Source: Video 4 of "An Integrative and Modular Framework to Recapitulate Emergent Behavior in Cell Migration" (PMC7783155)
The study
The authors grow U87 human glioblastoma cells as spheroids (closely packed 3D clusters), place them on Geltrex-coated wells in fresh serum-free stem cell medium, and film them for about a day. They track single cells and build a computer model of how cells in such colonies move.

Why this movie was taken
It is one of four movies in the basic description of spheroids of different sizes, made before the modelling; no inhibitor is mentioned for it. The file was matched to its caption by number; no label in the frames confirms it. One panel, bright field (grey), with the spheroid near the centre. The cells carry a nuclear H2B-GFP marker, but no fluorescence is shown here, so no colour reports a molecule. Cells leaving a spheroid are confined to the flat Geltrex surface. One frame every 10 min; the printed clock (h:min) runs from 00:00 to 22:50. Scale bar 100 µm.

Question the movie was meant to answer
How do individual cells in and around the spheroid move over time, and in what directions relative to it?

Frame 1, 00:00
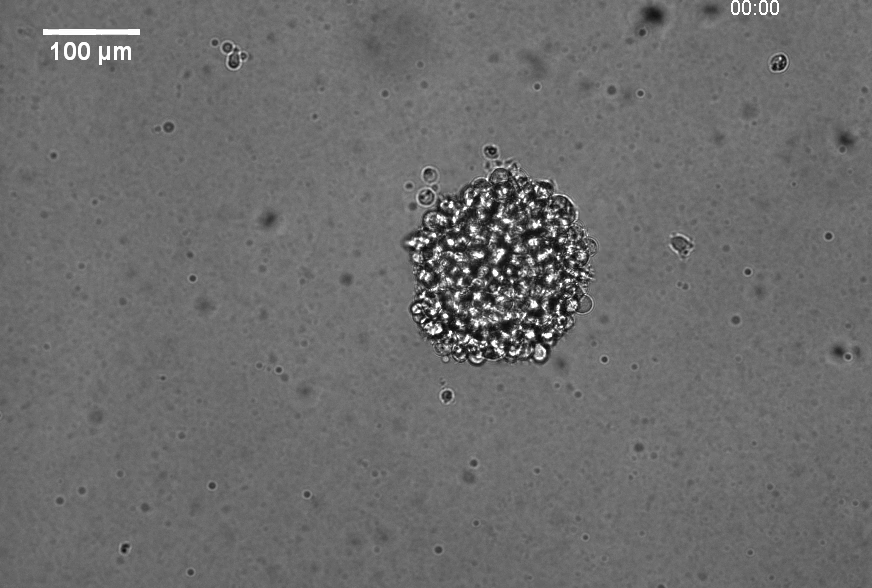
The glioblastoma cells are still packed into a compact ball about 190 µm across, and none has visibly begun to crawl away. U87 cells in a spheroid hold to one another through cell-cell contacts and to matrix they deposit themselves. The Geltrex beneath offers a competing attachment, rich in laminin and collagen IV. In other work, glioma cells bind such matrix through integrins, push out actin-driven protrusions and pull themselves forward with myosin contraction. Whether a cell stays or leaves should therefore depend on the balance between its grip on neighbours and its grip on the substrate. The movie asks how that plays out: when cells emerge, and whether they move straight outward, wander or return.

At this moment the rim cells are rounded and bulge from the surface as smooth domes, with no spread lamellae or long processes on the Geltrex, so the spheroid has probably only just settled. The interior cells overlap in depth and scatter light strongly, so they cannot be followed singly here. A few round cells or fragments lie close to the rim and farther off; they were probably shed during transfer rather than having migrated, and some may be dying. One isolated body has a ragged edge, possibly early spreading or blebbing.

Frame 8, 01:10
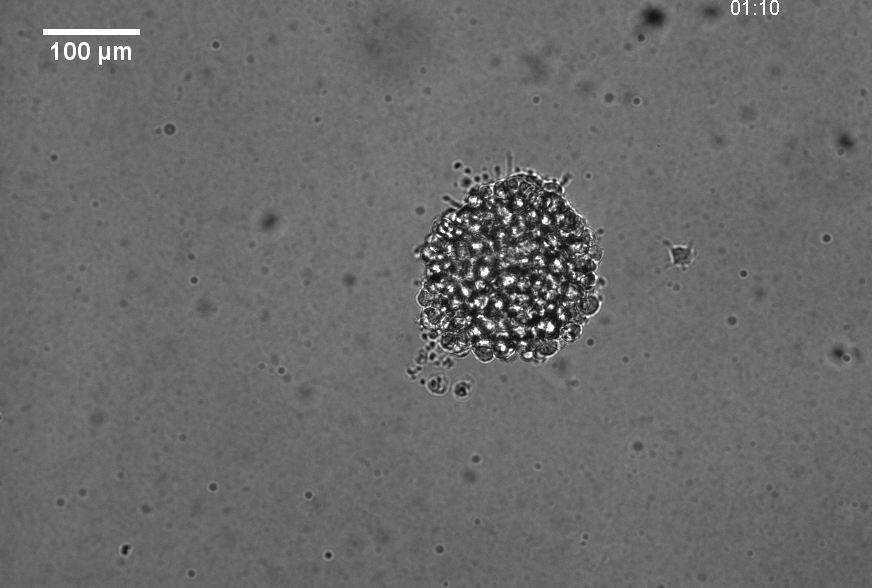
The rim cells have begun to grip the Geltrex, reaching out before any cell body leaves. By about 00:40 a thin, straight process projects from the top of the spheroid, and by 01:10 several more flank it, some roughly 20 µm long. They are probably actin-based protrusions that probe the matrix and form the first integrin contacts. The ball is still about 190 µm across with rounded cells along much of its edge, so cell-cell cohesion still dominates. It has shifted by only about 10 µm, perhaps settling or being pulled by uneven early attachments.

The isolated cell goes from ragged to triangular to angular with several fine spikes, yet barely travels: it is spreading without a single leading edge. This favours early spreading over blebbing for its first shape. The distant round cells have drifted off within minutes, confirming they were unattached; other round bodies and fragments have gathered beside the lower rim, more likely shed or drifting than migrating.

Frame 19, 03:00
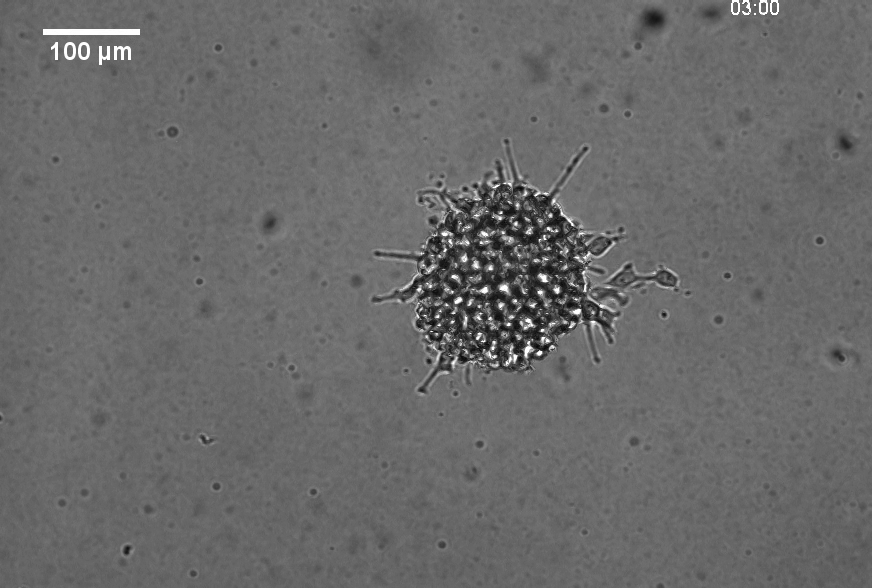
The balance has tipped toward the substrate: rim cells hold long processes on the Geltrex, the first cell bodies follow them out, and the matrix itself is being hauled in. Fine specks in the gel 40–100 µm from the rim have moved about 20 µm toward the spheroid, but those some 250 µm away only about 2 µm. Inflow that centres on the ball and fades with distance points to cell traction; U87 spheroids also contract collagen (PMC7192581). The process at the upper rim grows from about 20 to 65 µm in under two hours against this flow. That suggests a leading process rather than a brief filopodial probe, probably reinforced by microtubules as well as actin. Most processes point radially outward.

Emergence is clearest on the side facing the isolated cell. That cell sends a thin process toward the spheroid, while a rim cell extends toward it from about 02:20. By 03:00 the rim cell's body lies about 35 µm out and the two appear to touch. The isolated cell moved only modestly, so the emerging cell did most of the bridging. Attraction or contact guidance is possible, but one encounter could be chance. The ball has barely shrunk, so most cells still cohere.

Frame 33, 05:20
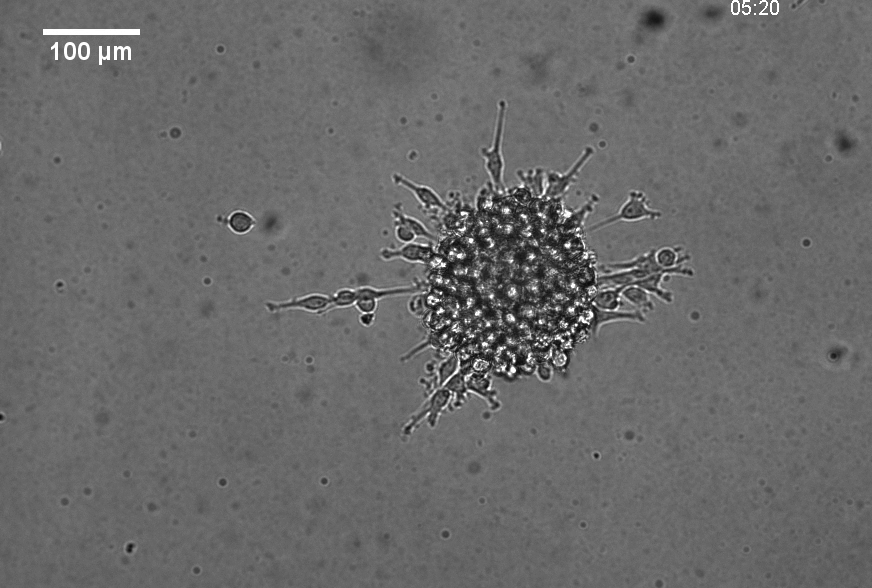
Emergence has become true departure, and it proceeds by saltatory, nucleus-follows-process migration. At the upper rim the oldest long process holds its tip almost still for over two hours while the gel around it slides some 12 µm inward; then a cell body moves into its base. The tip is therefore not simply pinned to the gel: it probably pulls the matrix in while slipping or regrowing. Gel 100–165 µm from the rim has now moved about 28 µm inward.

The fastest cell enters its process by 03:50, accelerates from about 1 to 2.5 µm/min, draws out a long tail, then loses it and lies rounded about 190 µm from the rim by 05:20. Its speed probably rose as rear adhesions gave way; the rounding may be recoil, though mitosis cannot be excluded.

Other cells leave less readily: one above the spheroid extends its process while its body stalls and slips back slightly, perhaps still tethered. Elsewhere cells leave in file or bundles, including beside the isolated cell, which has rounded up and barely travelled. Shared tracks or cell contact may guide them. Paths remain mostly radial, and the ball barely shrinks.

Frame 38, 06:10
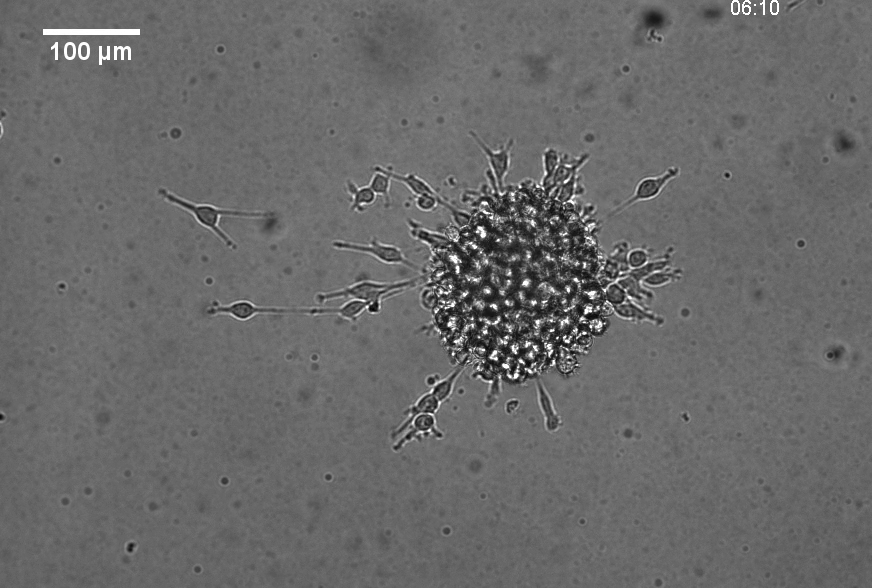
The departing cells now behave differently from one another, as adhesion is made and lost at each end of the cell. The fast cell ends its rounded pause and becomes three-pronged: it regrows an outer process and two inward arms, while its body moves about 35 µm farther out. The upper inward arm lengthens by some 20 µm back toward the spheroid, so it is a new protrusion, not an old tail. The cell stays single, favouring recoil over mitosis as the cause of rounding. The leader of the file advances about 75 µm (1.5 µm/min), drawing out a thin tail while the cells behind barely progress, so this file does not move as a unit.

Protrusion does not guarantee exit. Above the spheroid, the stalled cell loses its long process between 05:50 and 06:00 and becomes forked, probably because its front adhesion failed and it is repolarizing. In the bundle opposite the file, a rounded cell, by its position the once isolated one, slides back about 30 µm toward the spheroid, probably pulled by its neighbours: the first clear inward motion. Two touching cells detach together and briefly round up, again suggesting recoil. A new cell emerges from the previously quiet lower rim.

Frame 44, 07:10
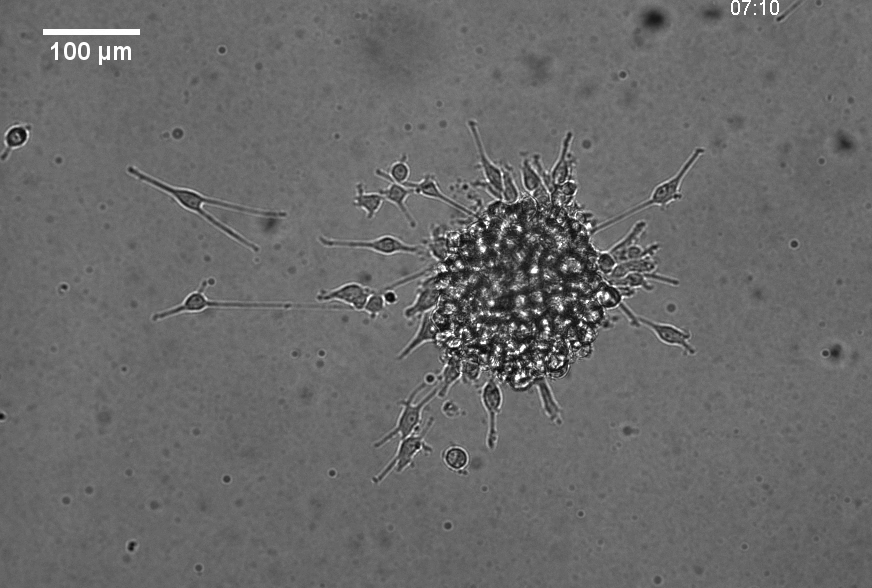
Cells are now leaving in two ways: by stretching out while staying attached, and as rounded cells needing little visible extension. The fast cell slows to about 0.4 µm/min. Its outer front lengthens while both inward arms also extend, by some 10–20 µm, so it is probably held back by opposed protrusions pulling at both ends rather than by a passive tail. The file leader moves about 50 µm while its thin tail still reaches its followers; a side branch near its body may be a second front.

Two round cells stand near the rim by 06:20. The left one seems to spread into a spindle within the hour. The one below is probably the rounded cell with a single process seen at the lower rim from 05:30; it is missing at 06:10 and a similar cell lies about 15 µm off ten minutes later, as if it lost its grip and resettled. It stays round yet moves outward about 65 µm in 50 min. Its short process could be pulling it, but weakly attached drift remains possible.

Exit stays uneven. The stalled cell above regrows an outward process while its body slips back, supporting repolarization under a tether. The lower-left bundle loses its bridging cell between 06:40 and 06:50, probably drawn back into the rim. Meanwhile, a new lower-rim cell extends within about 20 min.

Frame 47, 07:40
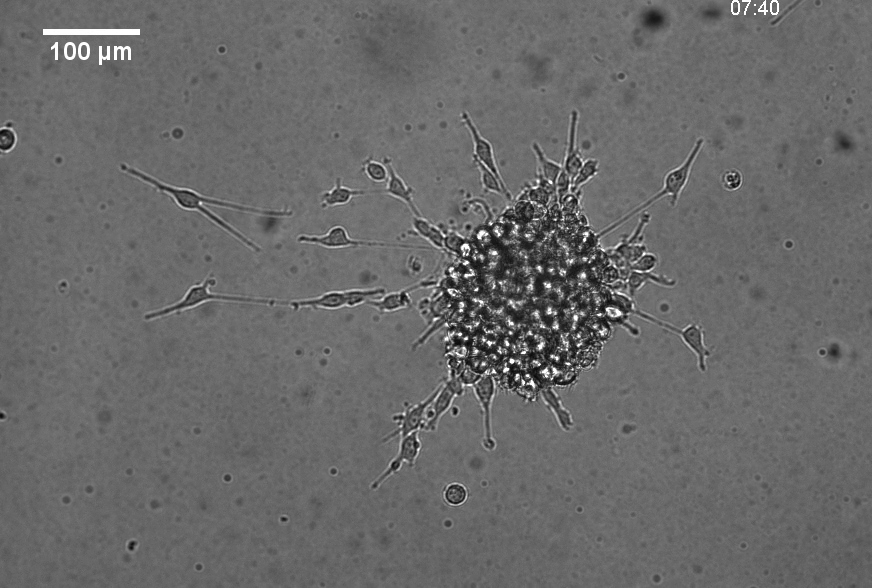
Nucleus-follows-process motility now repeats in a fresh cell: the one between the fast cell and the rim barely moves until 07:20, then its body surges about 60 µm in 20 min (roughly 3 µm/min). Its front gains only about 20 µm while a thin tail stays fixed near the rim, as if myosin drove the nucleus into an anchored process. The fast cell and file leader nearly stall, each still stretched between attached arms. Behind the leader, the follower reaches about 30 µm along the leader's tail but its body advances less, suggesting contact or track guidance.

Beyond the upper-left rim, the outer cell of the pair that detached together moves some 30 µm outward, while a third cell on a rim tether apparently slips back to the spheroid by 07:30. In the lower-left bundle a rim cell re-enters the gap, so retreat need not be final. The lower-right cell bends its front away from its radial path, probably repolarizing. The smooth round cell travels 37 µm without a visible process, which favours drift.

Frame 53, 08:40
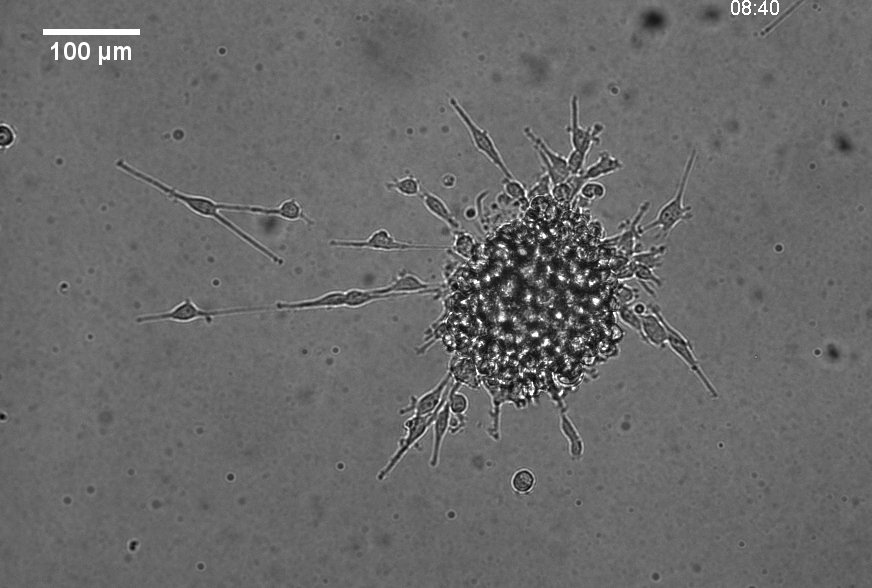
Inward motion is now common among the departed cells: a lasting rear attachment can pull the body back when traction shifts. The cell that surged before 07:40 slips about 45 µm toward the spheroid, mostly by 08:00. Its front tip holds until 08:10, then withdraws, so myosin can probably move the nucleus either way within an anchored process. The long-tailed cell on the opposite side also slides back about 30 µm with its front nearly fixed. The gel 100–165 µm from the rim moves inward only about 7 µm in this hour, its fastest rate so far, so the matrix cannot be carrying these bodies passively.

Beyond the upper-left rim, a thread joins the two cells that detached together until 08:20 and is gone by 08:30. The inner cell then lies about 25 µm inward, probably by recoil, while the outer cell reaches the fast cell's arm, perhaps guided by it. The lower inward arm of the fast cell lengthens by another 20 µm or so.

Outward recruitment continues: a new cell follows the lower-right one. The smooth round cell meets a rim process at 08:10, then leaves, favouring unattached drift.

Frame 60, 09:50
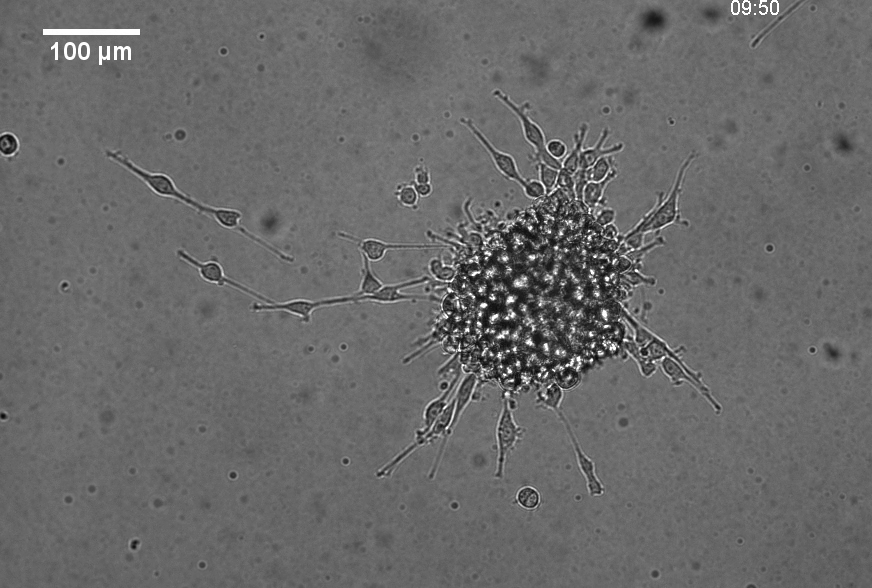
Cells now change direction by swapping one protrusion for another. The file leader grows a side process by 09:00, is triangular by 09:20, and has lost its old outer process by 09:40. It ends about 45 µm away, mostly sideways and slightly inward: the clearest departure from a radial path so far. Its old front probably detached while the branch took over traction.

Replacement can also restore the same heading. The upper-rim spindle loses its outer process by 09:00, slides back roughly 20–25 µm and rounds, then regrows a process outward. Its compass may persist, or crowded neighbours may leave only that side free.

The third file cell branches out and by 09:20 bridges to the cell that surged before 07:40. The cell on the fast cell's arm surges about 30 µm outward along it after 09:40, strengthening the case for contact or track guidance.

Recruitment continues as a body enters the lower-rim process by 09:00. Beyond the upper-left rim, the cell that recoiled and its rim-linked neighbour round up together and lie detached by 09:40, with a smaller body beside them. Both were separate cells before, so recoil fits better than division; the small body may be a bleb.

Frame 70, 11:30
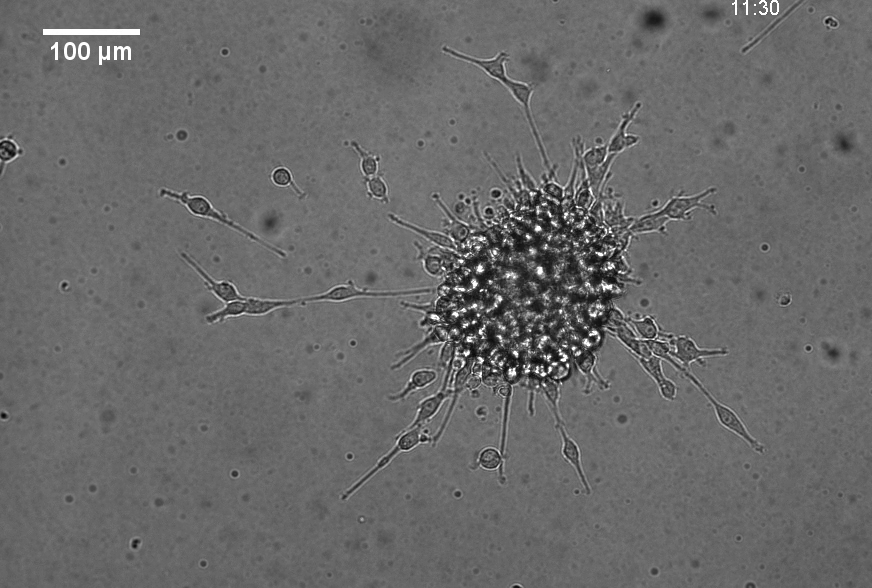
Two of the farthest cells have turned back, which shows that distance from the spheroid doesn't fix an outward heading. The cell following the fast cell's arm almost reaches its body by 10:20. It then grows an inward process and travels about 100 µm back between 10:40 and 11:30, off the arm, ending rounded with a short process. Contact inhibition of locomotion could explain the reversal. The fast cell holds its outer tip until after 11:10, then loses about 85 µm of it while its body jumps some 55 µm inward and its inner arm stays put, so the front adhesion probably failed and the cell recoiled. Matrix inflow has slowed to about 3 µm/h, far too little for either return.

Elsewhere guidance and radial exit persist. File followers advance until they bunch beside the nearly stalled leader, and a lower-right spindle moves out at roughly 0.9 µm/min. The two detached bodies grow processes and shift about 50 µm outward, so they are living cells, not blebs. The drifting round cell returns inward from 10:10 and settles beside the lower-rim process by 10:40, as that rim cell's body slips back into the spheroid.

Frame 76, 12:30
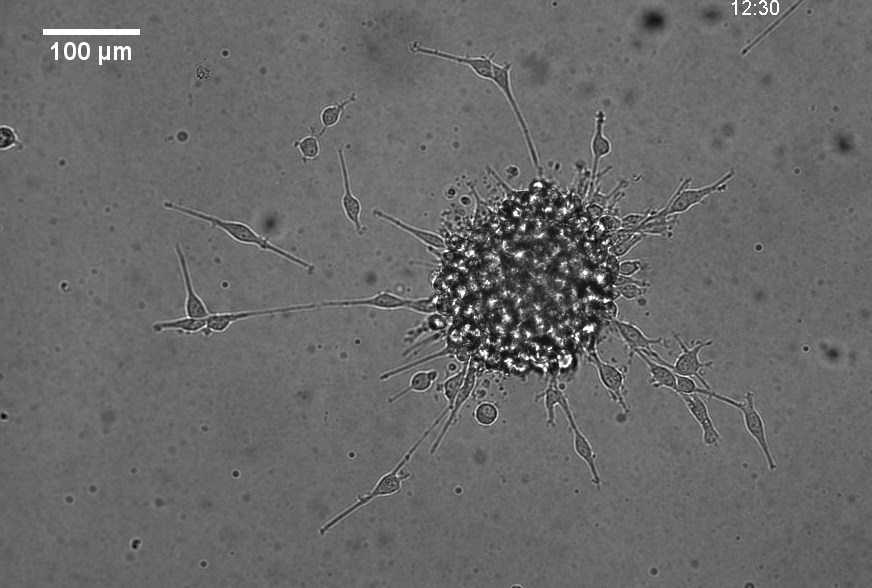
Inward migration continues as active repolarization rather than just recoil. The fast cell moves its body another 50 µm or so inward over the hour while its inner tip advances about 30 µm, so recoil alone cannot explain its return. The other returning cell travels some 70–75 µm inward and reaches the detached pair by 12:00. There its body pauses and a process of about 55–60 µm stretches outward, while the pair moves farther out. Contact inhibition could explain the pause, but the pair was already heading away.

Connected cells are also parting. In the lower-left bundle, the outer cell jumps outward by 11:50 as its neighbour slips back to the rim, suggesting that a contact under tension gave way. In the chain on the fast cell's side, the innermost body slides about 45 µm back toward the rim while the outer bodies advance, stretching the link between them.

The drifting round cell below moves about 20 µm inward by 12:00 as the rim process beside it disappears, so it may have been holding that process and been drawn in with it, or simply drifted. Lower-right cells still advance outward in file.

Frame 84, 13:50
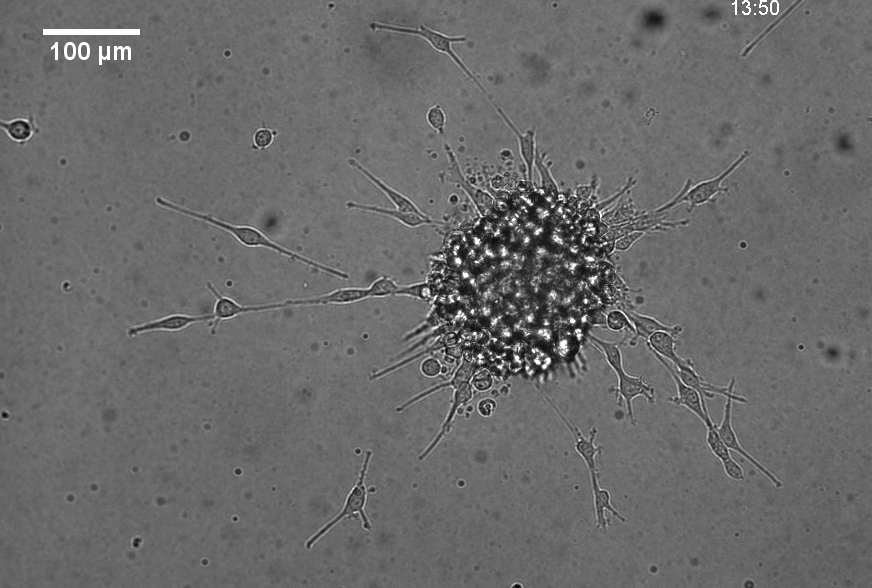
Departed cells now use the threads that link them as two-way tracks. In the long chain on the fast cell's side, one cell leaves its outer neighbours and travels about 135 µm inward (1.7 µm/min) until it bunches with the inner cells. Such sustained movement favours contact- or track-guided migration over recoil. At the upper rim, two touching cells part along their shared tail: the outer advances about 45 µm, while the inner slides some 75 µm back toward the rim.

The returning cell resumes inward and lies beside a rim cell, with its outward process left behind as a trailing arm.

Other tethers fail. The lower-left outer cell loses its link by 13:40 and becomes three-pronged. The upper-rim spindle rounds up by 13:10 and leaves the view at 2–4 µm/min, probably detached and drifting. The detached pair separates in opposite directions, which a uniform current cannot explain. Radial exit continues below, where a second cell follows the first outward on a thinning tail.

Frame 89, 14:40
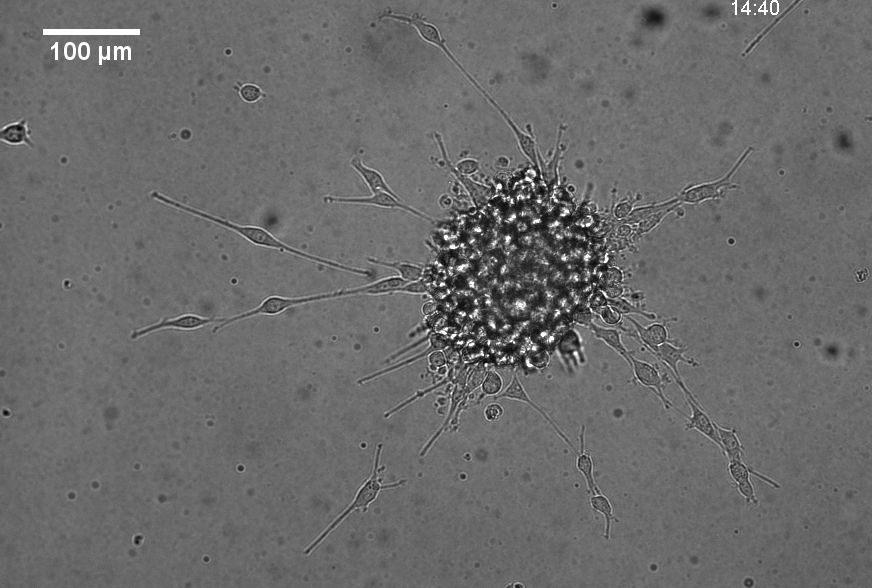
The link between neighbouring cells now serves as a track in both directions. In the long chain, a second cell follows the earlier returner, travelling about 50 µm inward and moving fastest after 14:30. Its outer arms merge into a tail still touching the outermost cell, so release of rear contacts probably lets myosin bring the body forward. At the lower rim, a triangular cell appears by 14:30 and extends along the thread left by earlier leavers, strengthening the case for track guidance outward.

Rounded shape doesn't preclude return: the upper cell of the former detached pair, now pear-shaped, moves about 60 µm inward after 14:00 along a rim cell's process, either crawling or being reeled in. Conversely, the two cells lying together beyond the upper-left rim move outward: the upper by about 45 µm with its tip held, the lower by about 35 µm as its arm lengthens some 25 µm.

The fast cell's inner tip extends about 25 µm and reaches the chain, while its body moves only about 10 µm. At lower right, a parallel spindle merges with the outward file.

